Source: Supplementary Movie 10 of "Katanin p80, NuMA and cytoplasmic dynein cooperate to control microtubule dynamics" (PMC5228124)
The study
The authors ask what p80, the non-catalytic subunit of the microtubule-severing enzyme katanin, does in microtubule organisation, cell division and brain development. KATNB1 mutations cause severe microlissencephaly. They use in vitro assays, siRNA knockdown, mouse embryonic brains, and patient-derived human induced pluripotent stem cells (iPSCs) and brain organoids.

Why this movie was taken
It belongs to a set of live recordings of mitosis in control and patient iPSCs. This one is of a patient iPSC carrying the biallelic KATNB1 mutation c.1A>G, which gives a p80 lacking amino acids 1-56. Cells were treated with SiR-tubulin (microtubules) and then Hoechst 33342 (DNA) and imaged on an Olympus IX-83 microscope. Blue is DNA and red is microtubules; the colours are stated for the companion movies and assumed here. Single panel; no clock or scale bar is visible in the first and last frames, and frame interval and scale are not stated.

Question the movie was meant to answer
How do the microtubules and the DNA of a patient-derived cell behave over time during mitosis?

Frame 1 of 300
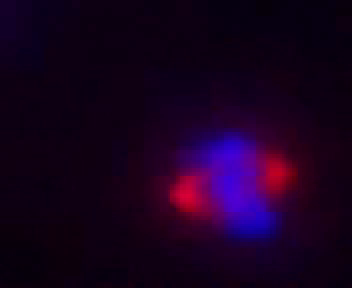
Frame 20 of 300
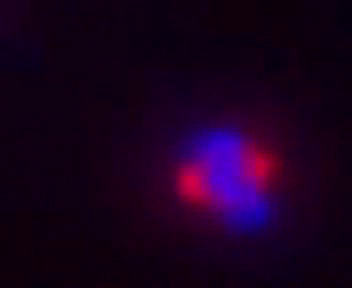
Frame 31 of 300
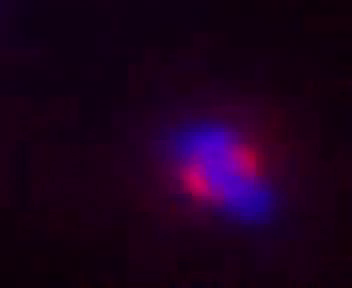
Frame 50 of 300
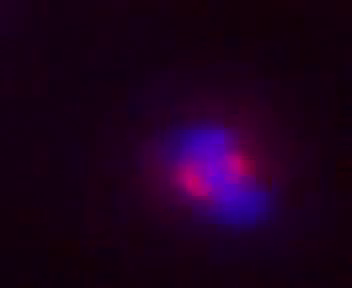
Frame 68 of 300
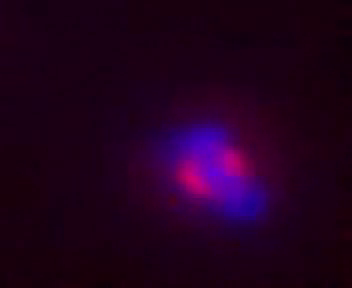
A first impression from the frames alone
An established bipolar spindle shortens to about half while its chromosome plate stays narrow. Seen: two compact SiR-tubulin poles on either side of a Hoechst band approach to about half their first separation, while the band stays narrow and in one piece. Established: spindle length is set by opposing outward (sliding, cortical) and inward (clustering, kinetochore) forces, and a disc tilted enough to halve pole spacing should look much broader. Inference: the force balance shifts inward after bipolarity is reached, which is a failure to maintain the spindle and not a failure to build it. The role of truncated p80 is untested here.

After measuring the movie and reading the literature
Patient cell's spindle collapses, as already reported
In this one patient stem cell the two ends of a division spindle move together to under half their starting distance while the chromosome plate stays nearly edge-on, which is more than tilting is likely to explain, but the source paper already reports this collapse with this same movie.

What cannot be tested comes first. This is one cell in a single plane, without depth, centrosome markers, a control movie showing microtubules, or rescue. True 3D pole distance, cause and patient-specificity stay open.

A cell that has built a two-poled spindle normally keeps its poles apart until anaphase. Here they come together. They start 92 pixels apart across the chromosome band and are 42 apart at frame 68, 45% of the start; a second tracker gives the same curve. The file repeats each exposure about ten times, so this is seven time points, not sixty-eight.

The obvious objection is that the spindle only tipped towards the camera. A disc-shaped plate tipped far enough to halve the pole distance would look much broader, and in a simulation it does. In the cell the plate's short axis is 14.8 pixels at the start and 15.5 at frame 68, with its long axis unchanged. It does widen a little, most along the pole axis (15.3 to 17.4 pixels). Taking the least favourable of sixteen threshold, baseline and width choices, tilt explains at most a 10% shortening. Nor do the poles blur. A plate shallow in depth would escape this argument. The observation is therefore confirmed for frames 1-68. It ends at once: by frame 78 the plate broadens, and by 233 it is round with one red mass in the middle, which could be a monoaster or a short spindle seen end-on.

The interpretation is half supported. Poles that close on an existing plate point to failed maintenance and not failed construction. An inward shift of force balance is not shown. Loss of spindle microtubules would look the same, and tubulin signal above background falls by about a third, although display scaling and bleaching muddy this. Dye toxicity is also open; the authors raise it themselves for apoptosis. The two other patient movies with microtubules do not repeat the collapse: one dips by about a fifth and recovers, the other shrinks by about a fifth and then leaves mitosis.

None of this is new. The legend of this very movie says the spindle collapses into a monoaster. The text says bipolar spindles form and then gradually collapse for want of p80-dependent maintenance, and Fig. S3a shows the stills. Collapse of bipolar spindles is also known after kinesin-5 inhibition and ATAT1 loss. This check adds only a distance curve and a tilt limit for one cell.

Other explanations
1. Rigid tilt of a normal spindle: excluded for frames 1-68 only if the plate is roughly a disc. A half-depth plate widens just 8.1 to 11.4 SD at 63 degrees in simulation, though steady pole sharpness speaks mildly against tilt. About 12%. For frames 205-300 an end-on view and a monoaster cannot be separated; at frame 184 the plate is again narrow with two red spots 28 px apart, so rotation does occur later.
2. Loss of spindle microtubules and not a change in motor force, as the mechanism of true shortening: falling background-subtracted red and pole heights fit, but display scaling and bleaching confound both. Not excluded, about 35%.
3. Dye or light damage as a contributor: the paper itself suspects cytotoxicity of the DNA and tubulin dyes for excess apoptosis. Light prolongs mitosis and delays centrosome separation, though no severe abnormality was seen in that study. Not excluded, about 30%. It can act together with 2.
4. Normal prometaphase shortening: by eye the control in Fig. S3d brings its poles closer between 0 and 5 min, before a plate, then lengthens. Unlikely here because a plate is already present and no recovery follows, about 7%.
5. Drift, splice or saturation: no exact duplicate frames; the fall continues across exposures; whole-field drift cannot change a distance.

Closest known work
PMC5228124 (source, opened): nearest; same event, same movie, same maintenance reading. Left as new: only a distance curve and a tilt limit for one cell.
PMC8394630 (opened at passages): ATAT1 loss gives monopolar spindles by collapse after initial centrosome separation, as described for PLK1 inhibition, with centrosome distances measured on 3D stacks; same kind of event, other gene, and the approach starts in the first minutes after nuclear envelope breakdown.
PMC9393730 (opened at passages): kinesin-5 inhibition in metaphase collapses bipolar spindles in RPE-1, imaged with SiR-tubulin and Hoechst; same kind, drug-induced.
PMC2686716 (opened at passages): NuMA siRNA; most cells form bipolar spindles with pole and alignment defects. I could not confirm that it is the source's reference 27 for NuMA 'spindle collapse'.
PMC4900577 (abstract opening only): RPE-1 spindles collapse when Eg5 is inhibited.

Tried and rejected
Two-Gaussian pole fit (fails from frame 49). Automatic lobe-to-lobe extent in movies 8 and 9 (kept only one lobe in most frames; replaced by seeded tracking). The centroid tracker also slips at frame 107 (16.1 px against 26.1 by peaks), outside the window. A first tilt limit of 7% used only the plate's minor axis; adding the width along the pole axis loosened it to about 10%. Absolute lengths: by eye the S3a and S3d scale bars imply plates differing about twofold, so only ratios are used. Exact clock from Fig. S3a: not consistent across all stills. The tilt simulation's shape and defocus settings are my assumptions.

